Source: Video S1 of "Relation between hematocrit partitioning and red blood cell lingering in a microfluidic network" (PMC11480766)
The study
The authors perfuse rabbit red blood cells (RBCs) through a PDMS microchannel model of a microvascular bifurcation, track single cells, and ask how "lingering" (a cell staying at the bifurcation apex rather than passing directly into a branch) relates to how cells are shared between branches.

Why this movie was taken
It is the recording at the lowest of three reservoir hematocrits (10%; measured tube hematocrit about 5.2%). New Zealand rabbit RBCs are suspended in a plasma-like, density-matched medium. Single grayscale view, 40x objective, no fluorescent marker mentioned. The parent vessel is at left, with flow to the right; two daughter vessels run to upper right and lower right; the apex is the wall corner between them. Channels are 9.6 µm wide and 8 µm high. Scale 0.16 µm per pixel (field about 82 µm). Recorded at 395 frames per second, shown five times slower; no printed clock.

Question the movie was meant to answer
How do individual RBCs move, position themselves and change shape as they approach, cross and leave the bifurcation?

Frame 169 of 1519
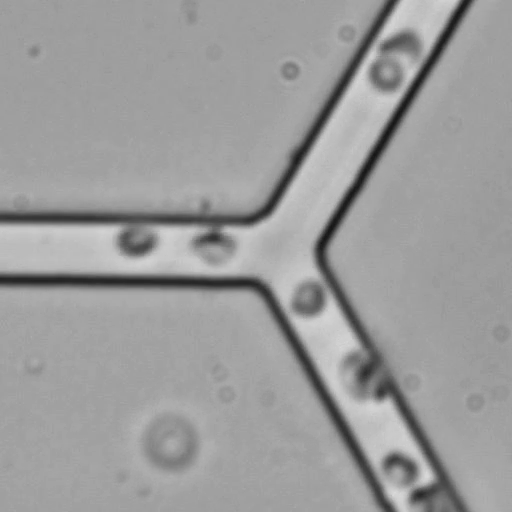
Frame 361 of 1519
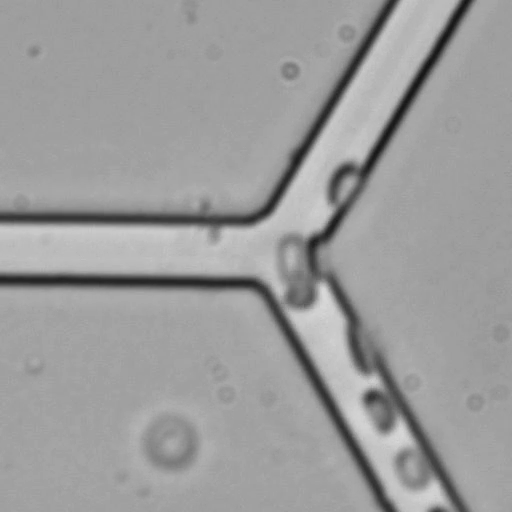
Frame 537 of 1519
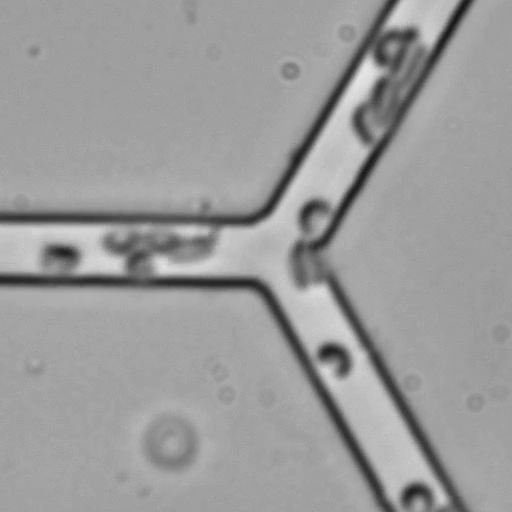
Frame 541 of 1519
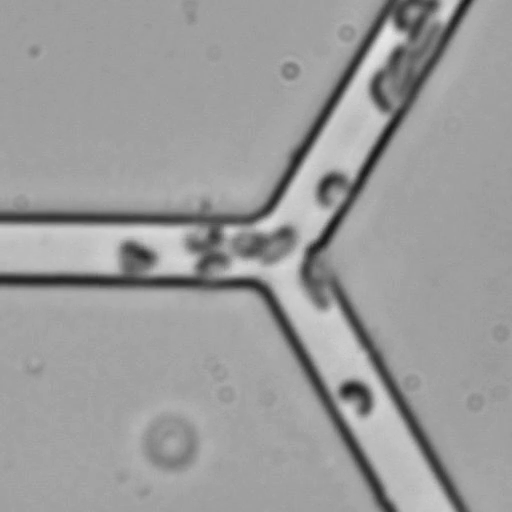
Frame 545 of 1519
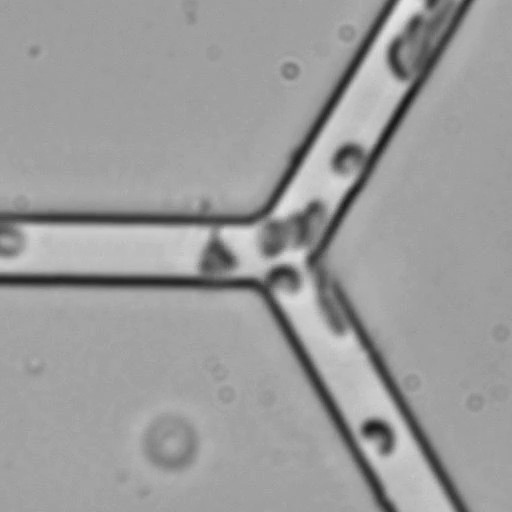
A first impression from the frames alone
Lingering has a second phase: released cells creep along the wall, then speed up. Seen: after letting go of the corner, several cells lie flattened on the apex-side wall. They start at roughly a third to a half of free-cell speed and reach about half to three-quarters before leaving view. In the 361 case the creep outlasted the apex stay (more than 100 ms to leave, against about 60 ms pinned). Inference: a residence time counted only at the apex would miss much of the delay. Lift away from the wall into faster flow could explain the recovery; so could loss of transient adhesion or unbending of the cell.

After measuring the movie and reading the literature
Red cells released from a fork creep, then accelerate
After being held at the corner of a vessel fork, red blood cells slide slowly along the adjoining wall and speed up while moving away from it, a pattern the source paper already measured.

Red cells that hit the corner of a fork can wrap round it before slipping into a branch. The question was whether a second slow phase follows, and why.

It does. Released cells lie on the apex-side wall, move slowly and accelerate. In the main movie 22 wall-hugging cells started at a median 0.41 of free speed; nine were followed to the far end and left at 0.61. With cells chosen only on their first isolated position, speed and wall distance rose along the track in 10 of 10, whereas mid-channel cells sped up in 28 of 58. The slow start repeats in both other movies (9 and 8 cells), but the speed-up could be followed there in only four cells, all of which sped up.

The first reader's times need correcting. The file appears to be a 30 fps copy of the 79 fps video: 1519 frames correspond to the 4000 recorded, and free speed then agrees with the paper. The cell of frame 361 crept for about 290 ms over a stretch that takes a free cell about 90 ms, after some 130-160 ms on the corner. That an apex-only residence time misses much of the delay is therefore shown for one cell.

The cause is not settled by this movie. The decisive test, speed against wall gap within single cells, was run and was inconclusive: wall distance and travel distance rise together (r = 0.94) and predict speed equally well. No never-lingering cell came within 2 µm of the wall, so the proposed refuter could not be tested. Comparing across cells, wall position explained far more than travel distance in S1 and S2 and somewhat more in S3, and cells beyond 2 µm follow the calculated duct flow. That favours drift away from the wall. Against it, the closest cells lag the calculated flow, the relation fails in S2 and S3 when the lumen-side edge is used, and cell length fell in 10 of 10 S1 tracks, so unbending may contribute. No release jump was seen at 20 ms resolution; smooth friction remains possible.

The core result is in the paper. Fig. S1b, Fig. S6 and Table S3 give slow entry, recovery and a still-reduced exit for all three experiments (0.24 v 0.33, 0.29 v 0.38, 0.25 v 0.35 mm/s), and the supplement attributes the S1 deficit to wall position. PMC13351919 describes the same wall sliding and return to the centre in vivo. Left as new are single-cell time courses and one rough delay estimate.

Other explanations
1. Unbending or shape recovery as main cause, about 0.13: image length fell in 10 of 10 S1 wall-huggers (8.8 to 8.5 and 8.4 to 7.9 µm in the slowest two, 15.4 to 12.5 µm in one that is probably two joined cells) and explains 0.32 of within-cell speed variance, less than position (0.69). In S2/S3 length fell in 2 of 4. It cannot be separated from lift, which it may drive.
2. Wall adhesion or friction that fades, about 0.12: no release jump seen; the largest step departure from a straight speed trend was 0.006-0.041 mm/s per cell, near tracking noise, and only 4 of 10 S1 cells had one backward step over 0.02 mm/s. This argues against stop-and-go at 20 ms resolution, not against smooth friction; the lag at about 1 µm would fit friction as well as lubrication drag. Albumin in the medium argues weakly against adhesion.
3. Ordinary near-wall transport unrelated to lingering (the stated refuter): untested under 2 µm. At 2-2.5 µm in S1 direct (5 steps, 3 cells) and slower (35 steps, 9 cells) cells moved at 0.26 and 0.25 mm/s; at 2.5-3 µm slower cells lagged in S1 and S2 (0.27 v 0.30; 0.31 v 0.34) and led in S3 (0.36 v 0.30). Compatible with lingering acting by placing cells on the wall, so this overlaps the best explanation.
4. Dragging by passing cells, about 0.05: seen for the 361 cell after about frame 406 and in the 550 episode, but the 361 cell before frame 400 and the 1480-1516 cell sped up alone.
5. Frame-rate or drift artefact: excluded for ratios.

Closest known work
PMC11480766 (source, opened): same slow entry, recovery and wall-position explanation, as distributions at two stations in all three experiments. Left over: single-cell time courses and a rough delay after release.
PMC13351919 (2026, passages opened): in vivo; states that healthy lingering cells deform, slide along the walls and gradually migrate back to the centre of the daughter, with lower daughter speed and acceleration from bifurcation to daughter. Differs: in vivo, speeds averaged per region, stiffened cells as comparison.
PMC5712576 (near-wall migration after arteriolar bifurcation) and PMC4179788 (non-inertial lift of red cells in microchannels): listings only, not opened.

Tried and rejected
First tracker lost fast cells through a low starting-speed guess; replaced. Classifying lingering by time near the apex failed: only 2 long S1 tracks with 3-4 kept frames there and none in S2/S3, because cells merge at the apex and only every third file frame is kept. Within-cell regression could not separate wall distance from travel distance. My earlier statement that cell length hardly changed is withdrawn: it fell in 10 of 10 S1 tracks. Reading file frames as 395 fps was rejected on speed and frame count.

